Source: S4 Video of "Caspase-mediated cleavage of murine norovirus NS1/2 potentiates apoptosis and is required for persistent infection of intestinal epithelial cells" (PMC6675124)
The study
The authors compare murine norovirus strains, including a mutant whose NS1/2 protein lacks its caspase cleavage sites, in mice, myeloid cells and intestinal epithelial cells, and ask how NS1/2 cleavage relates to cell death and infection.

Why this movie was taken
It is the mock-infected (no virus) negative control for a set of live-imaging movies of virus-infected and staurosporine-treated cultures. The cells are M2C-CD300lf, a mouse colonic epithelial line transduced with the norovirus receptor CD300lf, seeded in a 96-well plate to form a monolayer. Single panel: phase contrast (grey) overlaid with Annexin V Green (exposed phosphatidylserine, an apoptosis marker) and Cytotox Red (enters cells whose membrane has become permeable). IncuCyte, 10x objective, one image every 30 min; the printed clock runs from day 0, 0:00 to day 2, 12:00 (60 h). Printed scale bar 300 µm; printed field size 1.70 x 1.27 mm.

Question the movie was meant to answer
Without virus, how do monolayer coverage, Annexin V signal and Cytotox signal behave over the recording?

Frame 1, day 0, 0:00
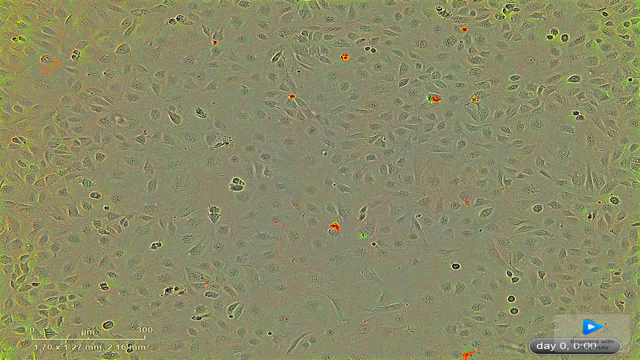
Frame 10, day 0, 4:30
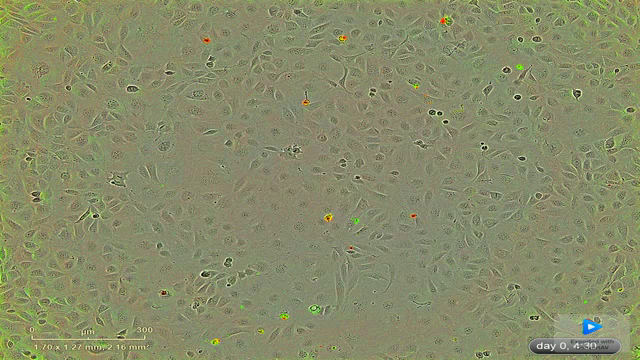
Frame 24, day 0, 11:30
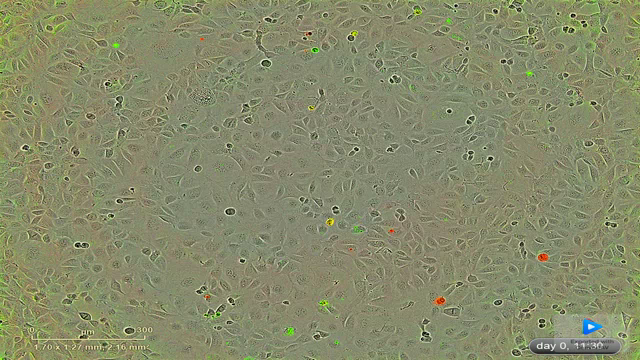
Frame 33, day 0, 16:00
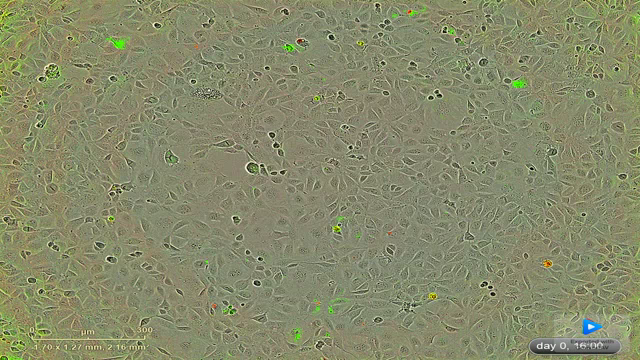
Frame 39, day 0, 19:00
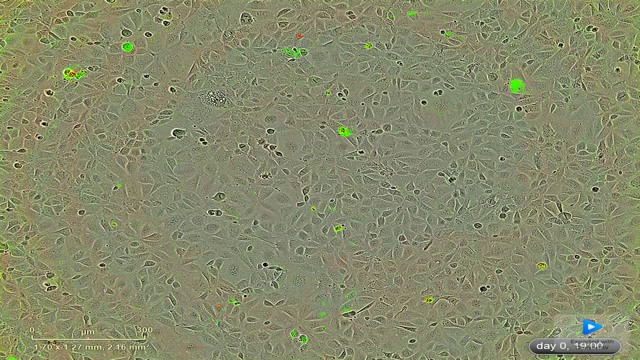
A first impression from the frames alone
Dead remains move from Cytotox-positive to double-positive to Annexin V-only, so Annexin V alone may mark old corpses. Seen: the remnant below the centre is mainly Cytotox-positive at frame 1, double-positive for much of day 0, and mainly Annexin V-positive during day 1. The two lower-right cells begin Cytotox-only at frame 23, gain overlapping Annexin V by frames 31-33 and lose most Cytotox later. The upper-left casualty has an intense Cytotox core up to about frame 62 but mostly Annexin V by frame 66. Established: DNA dye signal can fall as DNA degrades, while Annexin V can bind inner-leaflet lipid in broken cells. Inference: label order runs backwards in ageing remains, so Annexin V-only sites late in the movie mix early apoptosis with old corpses. This could explain part of the opposite trends in the two counts, and it affects the usual reading of Annexin V-only as early apoptosis.

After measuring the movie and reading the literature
Some dead cells lose DNA stain, keep Annexin
In this uninfected well 17 of 25 tracked dead objects that were once red (membrane-leak DNA dye) ended labelled by green Annexin V alone, so green-only can mean an old corpse, yet at most times after the first day few of the green-only objects had been seen to be red.

When a dying cell's membrane fails, Cytotox Red reaches its DNA, and Annexin V binds exposed phosphatidylserine. Annexin V alone is usually read as early apoptosis. The first reader proposed that corpses here pass from red, through double, to green-only. The cause cannot be tested: there are no raw channels, single-dye wells or DNA readout.

The sequence is real for the named objects. The remnant below the centre loses about three quarters of its red by frame 51 while its green stays level. Two lower-right cells are red at frame 23, acquire Annexin V by about frames 30-33 and lose most red within 5-10 h; the left one keeps a little. The upper-left casualty is not red-first, and its red drops abruptly near frame 62-63, as if a fragment was lost. Across the well, 17 of 25 ever-red tracks end green-only, 4 keep both labels and 4 end red-only. Red came clearly first in only 3 of 25. What repeats is the order of loss, not of entry.

In the staurosporine movie 103 of 151 red objects finish green-only. Early CR6 corpses do the same within about 7 h. Early CR6-delta-casp objects go against it: only 33% still carry green when red has halved. Late CR6 corpses hardly lose red at all (3 of 156), which argues against simple bleaching if exposures were equal. A staurosporine trend, shorter loss intervals in later-labelled cells, leaves some bleaching possible. Loss of DNA is the favoured reading, inferred and not shown.

The wider claim is mostly wrong for this well. Earlier red is found in 7 of 15 green-only tracks at frame 41, but 4 of 57 at frame 101 and 3 of 49 at frame 119. These are lower bounds; a tracking-free test allows about a fifth at frames 81-101 and is at chance at frame 119. In staurosporine the same test gives 89% against 21% by chance. So most of the mock Annexin rise is labelling without detected earlier red.

The paper plots the population form without comment in the passages read: staurosporine Cytotox falls from about 11% to 4% while Annexin V ends near 14% (Fig 10A). Its apoptosis percentages come from flow cytometry (Fig 9). Loss of DNA stain from late apoptotic cells through serum DNase is known (PMC4047901), as is PI decline after onset (PMC5003484). This is a new case of a known kind. Red lifetime differs between fields, but late S1 and S3 contradict a simple living-neighbour explanation.

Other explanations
1. Photobleaching or display drift (about 15% as main cause). For: in S5, later-labelled cells lose red after a shorter interval (rho -0.20, p 0.019) and half-loss date tracks onset only weakly (rho 0.37), as a clock-linked cause would give. Against: CR6 corpses keep a median 0.80 of red over 20 h (22% fall below half); the two lower-right mock cells halve in about 5 h; the upper-left core holds f46-f61. Equal exposure between wells is assumed.
2. Spectral overlap, unmixing or overlay masking (about 10% for red loss; about 35% as contributor to late green onset in the two lower-right cells). For: strong red darkens green in the overlay. Against: green stays level as red falls about fourfold in the remnant, and level at the upper-left drop. Untestable without raw channels.
3. Detachment, fragment loss or tracker swap. Fits the upper-left drop and could shorten lifetimes in moving monolayers. Does not fit the smooth declines of the other three named objects.
4. Primary necrosis with Annexin V entering later. Plausible for the two lower-right cells (red f23-24; sustained green f33 and f30). Explains label entry, not red loss.
5. Late mock green-only sites are early apoptosis or PS-bearing debris that never stained red. Favoured for most of them, because earlier red was not found; apoptosis itself is not shown.

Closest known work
Nearest: PMC4047901 (opened). Late apoptotic/secondary necrotic cells lose DNA dye signal (7AAD, DRAQ5) through serum DNase I. Same: permeable apoptotic corpses become DNA-dye-poor. Differs: mainly Jurkat cells, flow and confocal, human serum (heat-inactivated FCS was inactive); primary necrotic cells did not lose DNA in up to 5 h; no time-lapse of Annexin V on each corpse.
PMC5003484 (opened): single-cell traces in which PI falls after onset (attributed to RNA staining) and the PS probe pSIVA falls by bleaching. Same: permeability dye declines per cell. Differs: its PS probe fades too.
PMC5261025 (opened): live Annexin V with YOYO3 or DRAQ7, Annexin first. Passages read do not mention dye loss.
PMC3846476 (abstract only): DNase gamma fragments DNA in necrosis. PMC6695441 (abstract only): 21 tissue cell lines phagocytose.
Left as new: only the corpse-by-corpse passage to Annexin V-only in this epithelial live-imaging assay, and how large a share of late green-only it makes (large in S5, small in mock).

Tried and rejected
- Uncorrected red threshold: 44 of 132 tracks ever red; replaced by the leak-corrected 25 of 142 because green leaks into red.
- Absolute colour thresholds: rejected because the field tint drifts.
- 'Label order runs backwards' as a rule: rejected. Red first in 3 of 25 mock tracks. In S5, red first in 27, green first in 43, within 2 frames in 70, never green in 11 of 151.
- All late mock green-only as old corpses: rejected.
- Red loss only in living sheets: rejected as a general rule by late S1 and S3.
- In the infected movies S1-S3 the proximity test is weakly informative because past red covers much of the field.

